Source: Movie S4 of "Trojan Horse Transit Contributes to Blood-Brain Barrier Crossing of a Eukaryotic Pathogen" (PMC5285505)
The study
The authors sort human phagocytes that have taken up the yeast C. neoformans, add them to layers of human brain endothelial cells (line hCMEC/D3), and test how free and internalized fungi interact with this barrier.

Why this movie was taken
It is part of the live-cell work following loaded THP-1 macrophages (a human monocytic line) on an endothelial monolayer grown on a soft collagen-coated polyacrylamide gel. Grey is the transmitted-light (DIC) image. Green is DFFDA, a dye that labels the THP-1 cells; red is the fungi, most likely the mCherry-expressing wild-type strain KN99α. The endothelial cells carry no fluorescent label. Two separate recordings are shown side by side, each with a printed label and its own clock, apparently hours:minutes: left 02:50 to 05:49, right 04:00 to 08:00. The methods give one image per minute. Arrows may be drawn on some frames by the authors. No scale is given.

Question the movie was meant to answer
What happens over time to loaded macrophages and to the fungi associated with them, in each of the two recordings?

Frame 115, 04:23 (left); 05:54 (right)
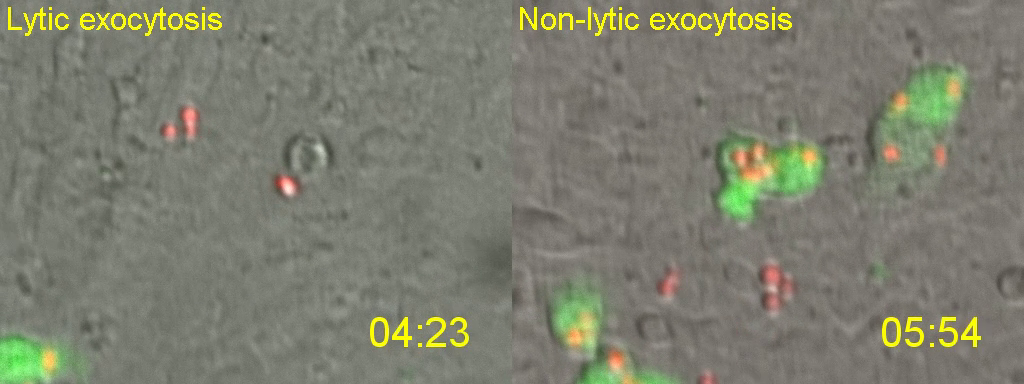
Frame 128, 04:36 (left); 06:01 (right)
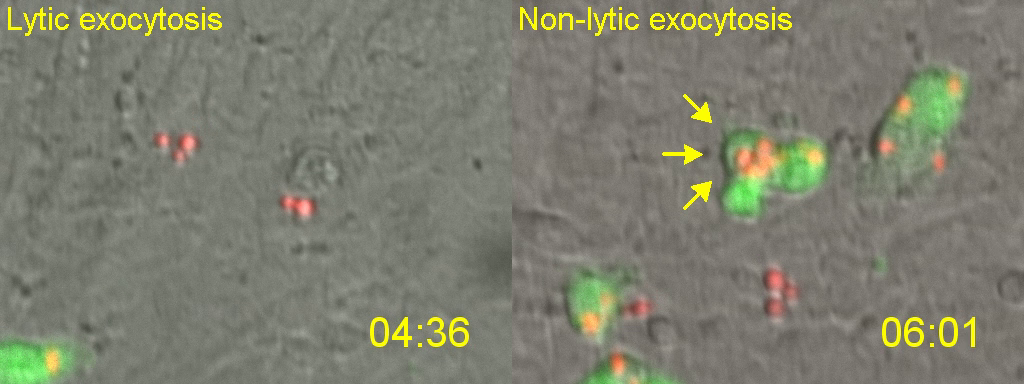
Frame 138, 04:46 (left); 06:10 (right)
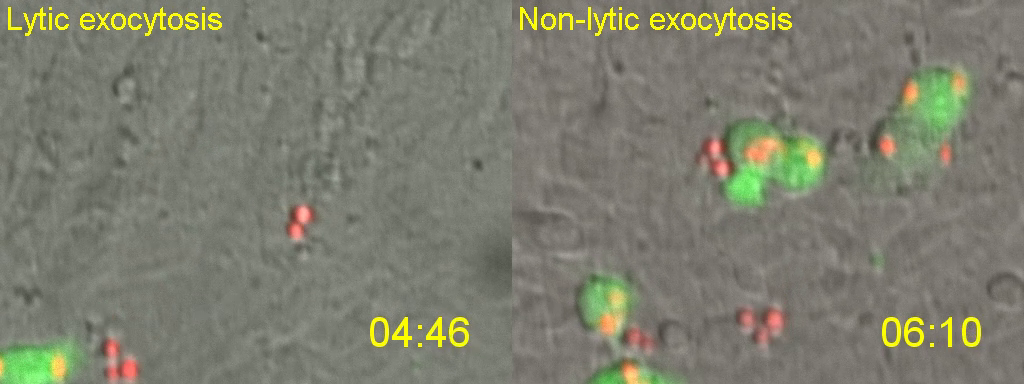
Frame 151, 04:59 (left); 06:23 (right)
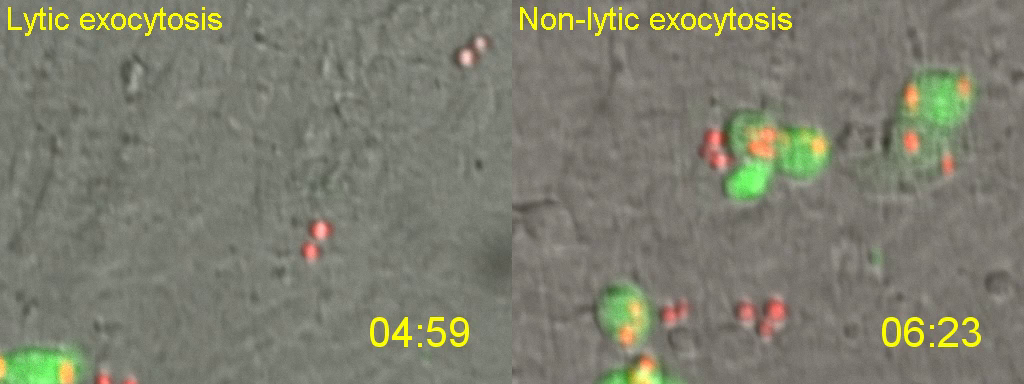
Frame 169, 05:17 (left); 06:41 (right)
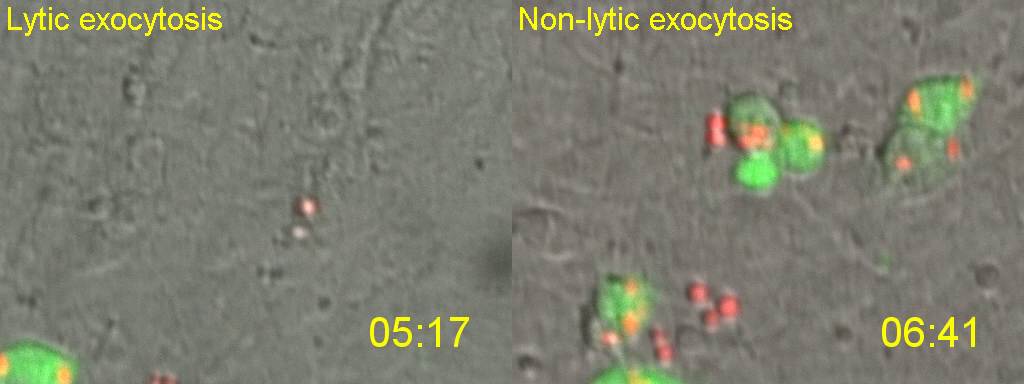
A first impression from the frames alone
Partial, single-file expulsion through one site while the host rounds up. In about three minutes the packed yeasts form one row running from the contact with the neighbouring macrophages, across the base of the host and out of its free side. Two bright yeasts and a smaller third end up outside, and a clump stays behind. By 06:07 to 06:10 the host shows a smooth DFFDA-bearing dome, whereas before it looked lower and crowded. Non-lytic release is known. A queue through one point, stopping midway as the host rounds, suggests a narrow pore or tubular phagosome that closed again, perhaps with cortical contraction. Separate phagosomes, only one of which fused, would also fit.

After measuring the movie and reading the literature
Macrophage ejects some yeasts and keeps the rest
In one recorded event, a human macrophage pushes two yeasts and a small bud out of one side within about three minutes, one behind the other, and keeps the rest of its load; most of its rounding had come earlier.

The tests that would decide the mechanism are missing: there is no membrane marker, z-stack, outside-only stain or perturbation, and there is one event in one cell. What follows describes that event only.

The dim macrophage in the three-cell cluster releases part of its load. No red lies outside its green outline in measured frames up to 133; then 91, 387, 497 and 584 red pixels are outside in frames 134 to 137, while red inside falls from about 1,600 to 1,200 pixels. The leading yeast moves from -69 to -96 pixels relative to a yeast in the neighbouring cell between frames 133 and 136, and a second reaches the same edge about one frame later. A smaller object beside the leader may be its bud. A clump stays to the end, about 110 minutes, with no further release in sampled frames. A display pause precedes the event but does not touch it. Red brightness inside also changed before release, so the fractions are approximate.

Rounding is only partly tied to release. The free-edge radius had fallen from mostly 45-54 pixels at frames 60-84 to 29 by frame 102, about 25 minutes before release. Against a clean separation, the radius dips briefly to 22.9 at frame 134, and the dome top rises about 7 pixels relative to the neighbour's yeast between frames 132 and 136. The dip coincides with the worst fit, as yeasts bulge through the edge, and the reference yeast itself moves. Contraction at release is therefore possible but unsupported.

The best reading is ordinary partial non-lytic exocytosis at one place on the free side. Published work shows phagosome fusion with the cell surface and exit within about two minutes; a review says exit can be complete or partial. Separate phagosomes explain the leftover clump most simply, and a clump in the cleft appears to join this host's load around frames 60-75. A shared compartment with a pore that closed is not excluded, but attached yeasts would leave in single file through any opening, and only three frames hold the transit.

The source paper reports the event as known nonlytic escape, with three arrows; the passages read are silent on order and number. None of the three other movies opened repeats it in sampled frames: S6 shows one budded yeast leaving an endothelial cell slowly, S5 and S7 nothing comparable. The main timing study was not available, so earlier description of sequential exit is unchecked.

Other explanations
(a) One shared phagosome with a narrow pore that closed midway, about 15%. For: row forms from a packed clump, second yeast follows within a minute. Against: no marker and no sign of closure; attached or budding yeasts would leave in line through any opening. (b) The expelled yeasts are a joined mother-daughter chain, so single file is trivial (compatible with either compartment reading, so no separate share). For: the released group stays together from f136 into at least f175. Against: attachment cannot be seen. (c) The row was already outside, under or above the cell, about 10%. For: one widefield plane, no outside stain, and red brightness varies before release. Against: orange until about f131, bright DIC rim only once past the edge; the left yeast sat at -63 to -72 px from f110 to f133, about 16 min. (d) Cortical contraction squeezing yeasts out, about 10% as a contributing cause. For: earlier rounding, the brief radius dip at f134 and the dome rise at f132-136. Against: the dip falls where the yeasts distort the fitted edge, and published work finds no consistent actin rise at expulsion. (e) Lysis, under 5%: the host remains visible and green for 110 min. (f) Passing free yeasts captured at the edge, under 3%: outside red is zero to f133 and rises as inside red falls.

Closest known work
Nearest opened: PMC4756110 (passages), a review stating that non-lytic exocytosis 'can be complete or partial' - same outcome; it gives no exit order in the passages read. PMC2920849 (passages): expulsion by phagosome-plasma membrane fusion within about two minutes, actin not the driving force - same process and time scale; no single-file partial release in the passages read. PMC10019626 (passages): scores release of at least one yeast whatever the number expelled. PMC7692806 (passages): review, exocytosis lasts 4-12 min. PMC1988836 (passages): extrusion, vacuole after complete extrusion, cell-to-cell transfer. PMC6734394 (passages): neutrophils, nothing on order. PMC7482070: no match for partial or sequential. Stukes et al. 2014 (PMC3993439) and Nicola et al. 2011 (PMC3150755) were not available. Left as new: at most the description of one-behind-the-other exit at one place, in one event; whether it has been described in the unavailable papers is unchecked.

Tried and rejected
Rounding mainly during release: not supported, as most of it precedes the event; a small coincident dip and dome rise remain. Frozen frames: a pause exists but ends before the event. Later second release: not seen in sampled frames. Inside/outside counts after about f178 were not used: the cluster drifts and the red overlay changes. Exact yeast counts inside the host: not possible, only 1-5 overlapping peaks resolve. Lower-left macrophage as a repeat: yeasts come and go beside it, but no clean release could be separated from drifting free yeasts.

